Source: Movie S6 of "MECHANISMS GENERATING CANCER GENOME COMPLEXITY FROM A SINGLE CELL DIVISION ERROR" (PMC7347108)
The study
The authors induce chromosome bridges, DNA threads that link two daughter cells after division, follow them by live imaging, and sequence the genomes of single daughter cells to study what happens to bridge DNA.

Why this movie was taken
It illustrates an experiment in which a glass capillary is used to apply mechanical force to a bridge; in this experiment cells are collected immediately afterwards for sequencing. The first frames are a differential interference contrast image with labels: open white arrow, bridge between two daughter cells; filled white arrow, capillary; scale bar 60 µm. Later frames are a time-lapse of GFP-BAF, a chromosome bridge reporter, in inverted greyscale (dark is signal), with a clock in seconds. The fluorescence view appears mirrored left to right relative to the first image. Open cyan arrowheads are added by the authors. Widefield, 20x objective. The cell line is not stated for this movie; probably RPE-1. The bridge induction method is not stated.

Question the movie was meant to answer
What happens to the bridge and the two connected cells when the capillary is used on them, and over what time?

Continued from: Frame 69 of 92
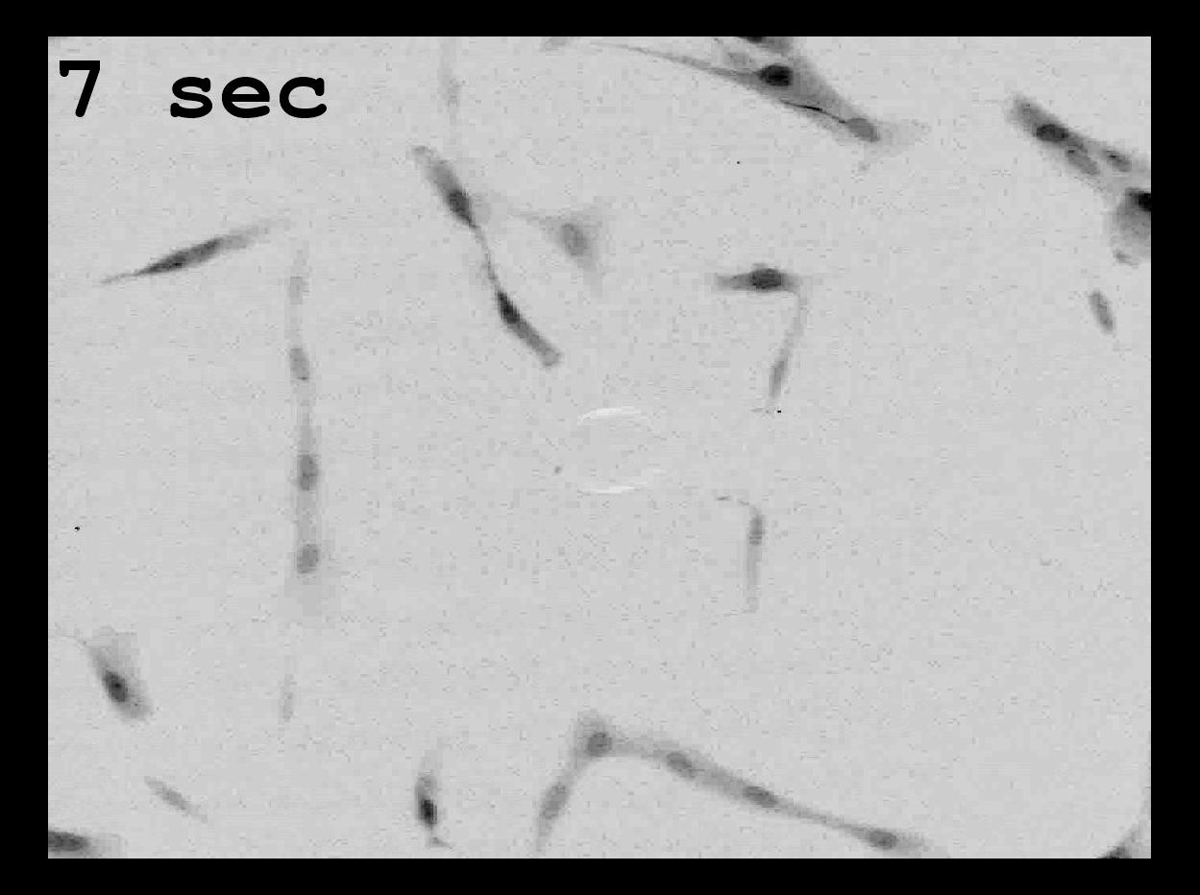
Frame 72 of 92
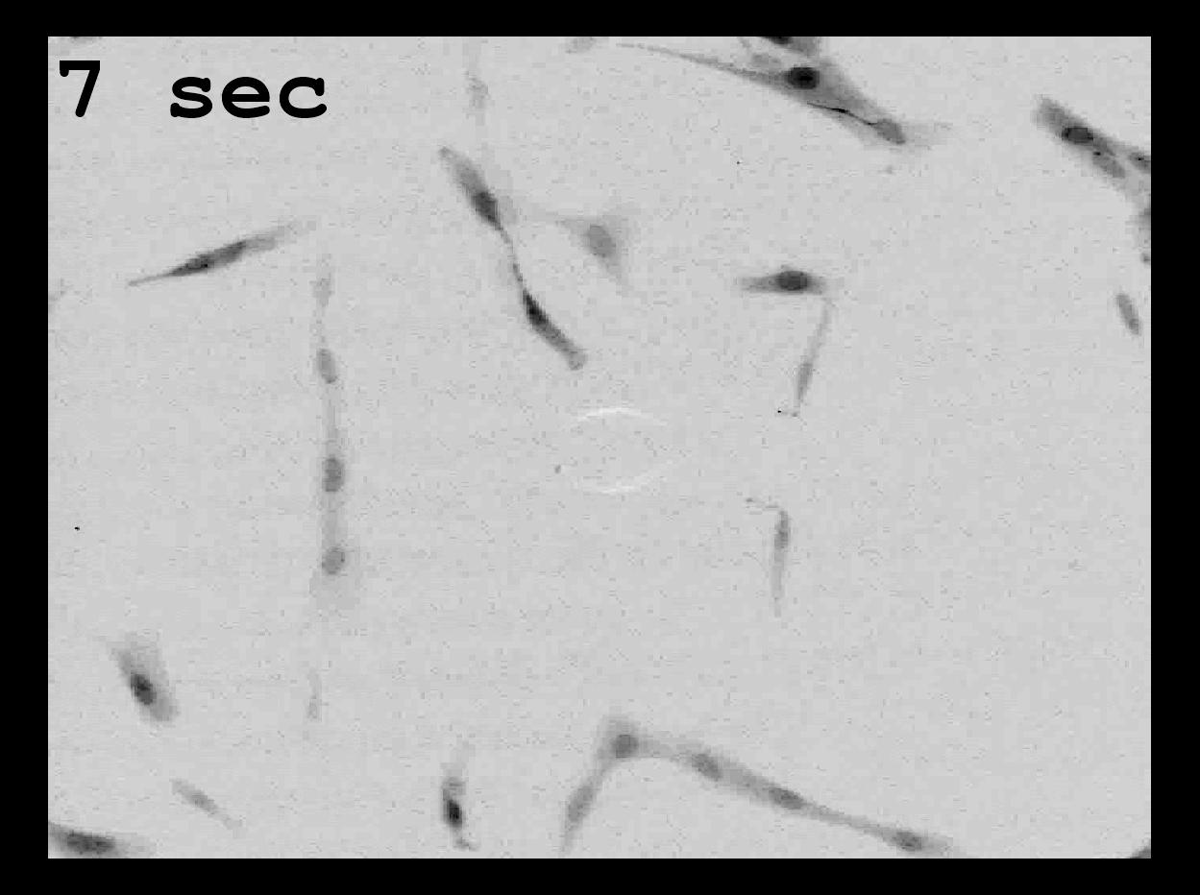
The broken bridge changes only slightly in this interval of less than half a second. Both sisters ride with the dish, which carries every cell about another 14 µm past the glass. The lower sister's GFP-BAF remnant keeps pace with its cell and shortens by perhaps another 1–2 µm to about 20 µm, so its gap to the rim widens to over 45 µm without straightening or drawing out. That further weakens the idea of an undetected strand still pulling from the capillary.

The remnant's sideways bend also persists. Overstretched chromatin and its sleeve may have deformed permanently, or the remnant may have stuck to the dish; slow recoil against drag fits the continued creep best. The upper sister keeps its short stub. The dark speck beside that stub is fixed in the camera, so it is not condensed chromatin at a broken end.

Each sister probably now carries part of the bridge DNA, with both cells still attached and their nuclei about 84 µm apart.

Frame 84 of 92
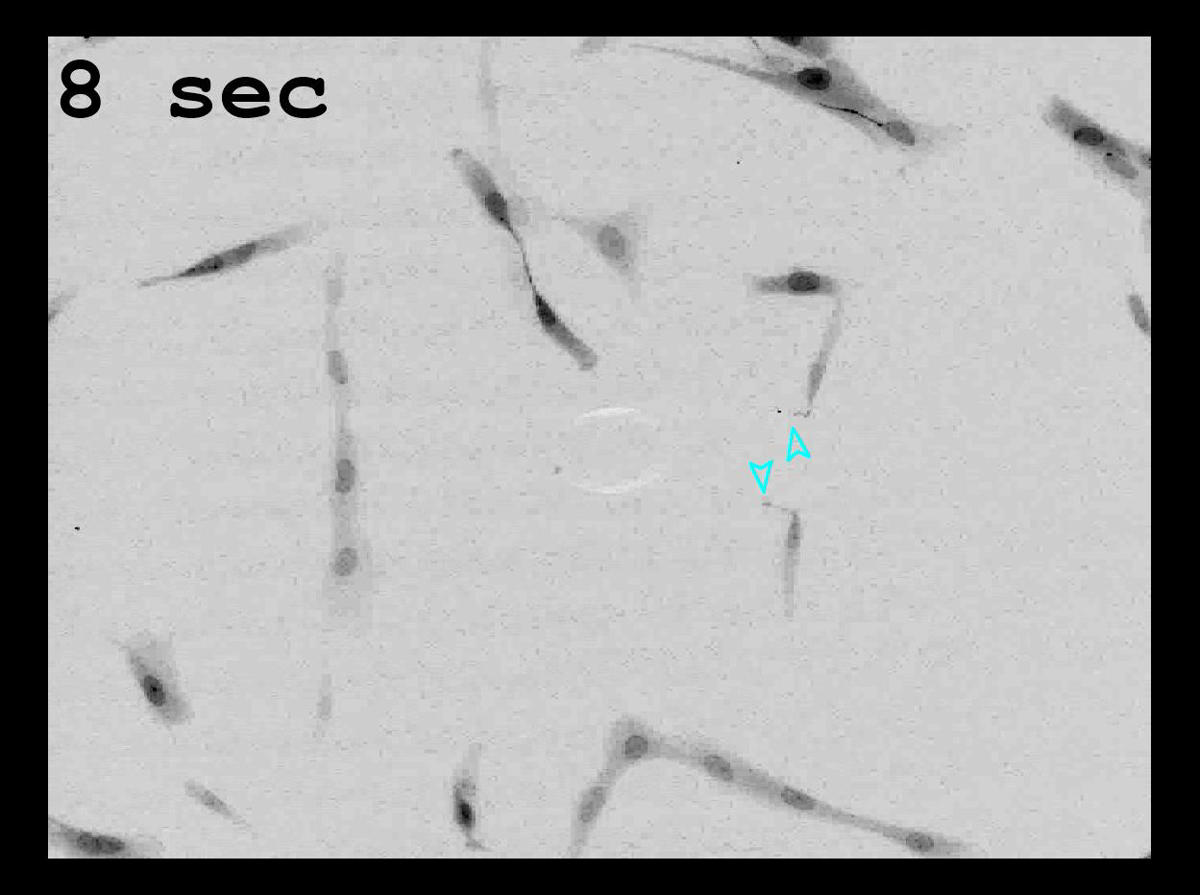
The pull on the bridge has ended, and its two broken ends stay apart. The dish carries all the cells about another 6 µm, then stops at about 7.7 s. The authors' arrowheads now mark a GFP-BAF remnant on each sister, about 50 µm apart with no visible thread between them. This supports the view that both daughters kept part of the bridge. The upper stub is now clear of the camera-fixed speck and is a short, sideways-bent thread of about 8 µm.

Both remnants keep creeping back toward their cells after the dish stops. The lower one shortens from about 20 to 17 µm and carries a denser spot at its end. Flow from the moving dish therefore no longer explains the bend. The continued retraction favours slow viscous recoil and argues against the free end being firmly stuck to the dish, though some lasting deformation is likely.

Both sisters remain attached, with their nuclei still about 84 µm apart. Untouched bridges that rode the same dish persist, so the glass's local pull probably caused the break, roughly three seconds after contact. Any DNA damage at the ends cannot be seen here.

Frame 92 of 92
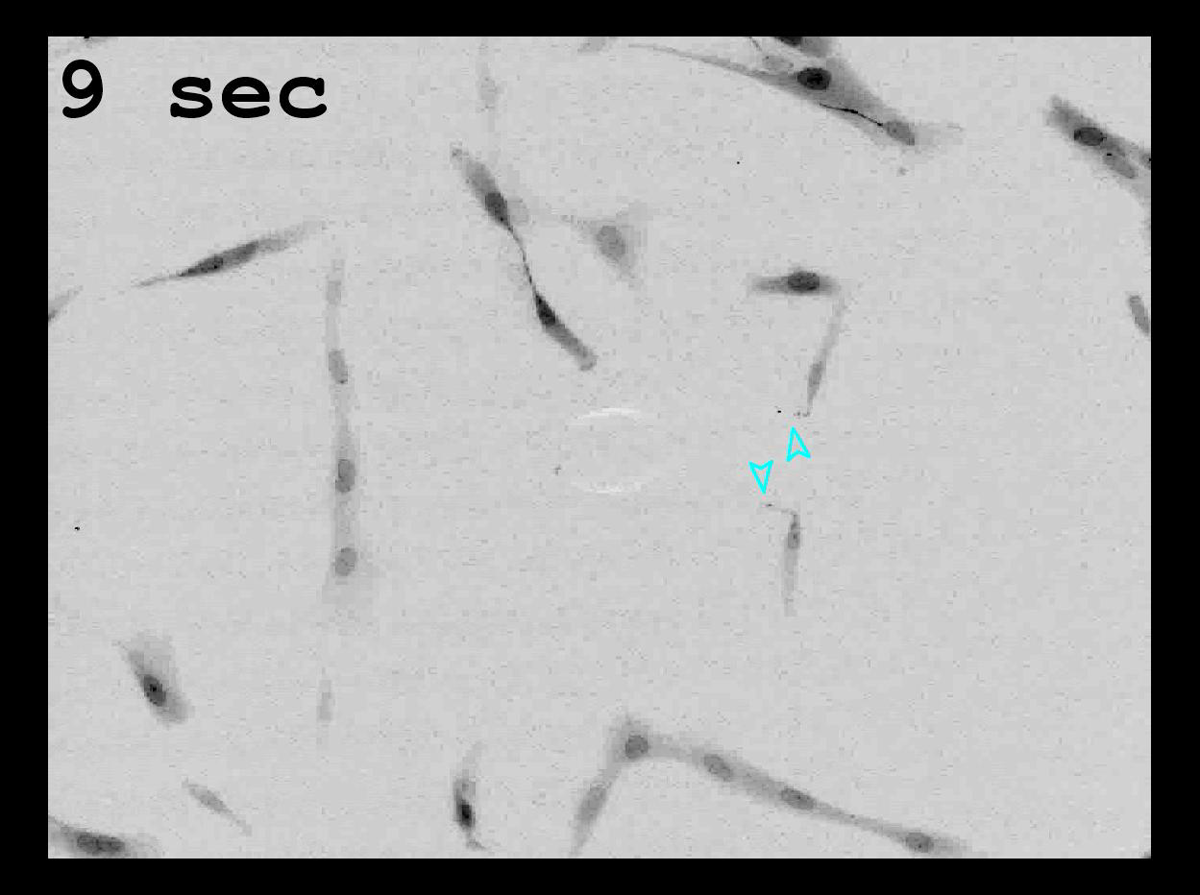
The sisters changed little over this last second: the bridge stays broken with the dish at rest. Each cell keeps its bent GFP-BAF remnant, and the ends do not rejoin. The dense spot at the lower remnant's tip creeps about another 1 µm toward its cell, so recoil has slowed almost to a stop. The upper stub looks slightly more broken up, but it is too faint to call this fragmentation. The lower remnant's lasting bend fits permanent deformation, or recoil now too slow to finish here.

Both sisters remain attached and elongated, with nuclei about 84 µm apart and no obvious loss of GFP-BAF from their cell bodies. Gross leakage is therefore unlikely, and the torn cytoplasmic sleeves have probably sealed, although small leaks would escape notice. In other work, BAF gathers at nuclear envelope ruptures together with lamin C, which builds up within tens of seconds (PMC9617480). No such build-up is evident at the nuclei, but a few seconds after the break is too early, and the resolution too low, to exclude one.

The system thus went from one connected pair to two separate, adherent cells within seconds, probably by mechanical force alone. How the DNA is divided, damaged or repaired needs sequencing.

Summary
Two sister cells begin joined by a GFP-BAF thread, probably continuous bridge chromatin inside nuclear envelope and a thin cytoplasmic sleeve. Their nuclei are about 84 µm apart and both cells are anchored to the dish, so sideways displacement loads the thread between them. The dish carries the cells past a fixed capillary by about 160 µm, at roughly 23 µm/s on average, far faster than cell migration. The thread stays nearly straight until about 2.7 s, when the glass catches its middle. It then wraps around the outside of the rim, with both arms traceable for the next two seconds or so, and the cell tips act as pivots while the nuclei keep their spacing. At about 5.6 s, when the loop's path is about twice the straight line, the upper arm lets go and retracts from over 40 µm to about 14 µm within half a second. The lower arm stays straight a little longer, probably sliding round the glass, then comes free at about 6.5 s and recoils. By 9 s each sister remains attached with its own short, bent remnant, the ends about 50 µm apart.

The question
The capillary breaks the bridge, and both sisters survive the pull attached, elongated and apparently not leaking over the seconds shown. Engagement to the first release takes just under 3 s, and both arms are free by about 4 s. The movie answers this clearly for the outcome: frame 29 shows the joined pair, frames 56 to 60 the upper arm parting, frame 66 the slack lower arm, and frame 92 two separate remnants with no visible thread. Untouched bridges on the same moving dish persist, which implicates the local pull. It answers only partly how the bridge breaks. The upper side very probably fails first, but the exact site is unseen because the stretched thread fades at the far side of the loop. DNA sharing, DNA damage and longer-term survival cannot be judged.

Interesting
1. Recoil is fast, then slow. The lower remnant's reach drops from about 35 to 25 µm in 0.4 s, then creeps to about 17 µm over the next two to three seconds, including after the dish stops, while its end becomes denser in GFP-BAF. Viscous recoil of overstretched chromatin fits this, and firm sticking of the free end to the dish does not. The remaining bend suggests some permanent deformation. Stretching bridges below breaking point and releasing them would separate the two.

2. The lower remnant is about twice as long as the upper one. Together with the upper arm letting go first, this suggests that the bridge failed nearer the upper sister, giving the daughters unequal bridge DNA. Confidence is moderate for the site and low for the DNA, because stretched DNA may be too thin to detect and some could remain on the glass. In Movie S3 of the same paper, a bridge left alone also stretches unevenly and breaks in its thin, taut part. Brighter DNA labelling, repeated pulls and paired daughter sequencing would test it.

3. The bridge fails while cell adhesions hold, and the nuclei show no visible deformation and shift by about 1 µm or less. Bridge chromatin may therefore be the weaker link, at least under this fast pull; slower actomyosin pulling might allow DNA payout instead. I am fairly sure that the adhesions held, but the rate effect is a guess. Calibrated pulling at several speeds, with nuclear and envelope markers, would test it.

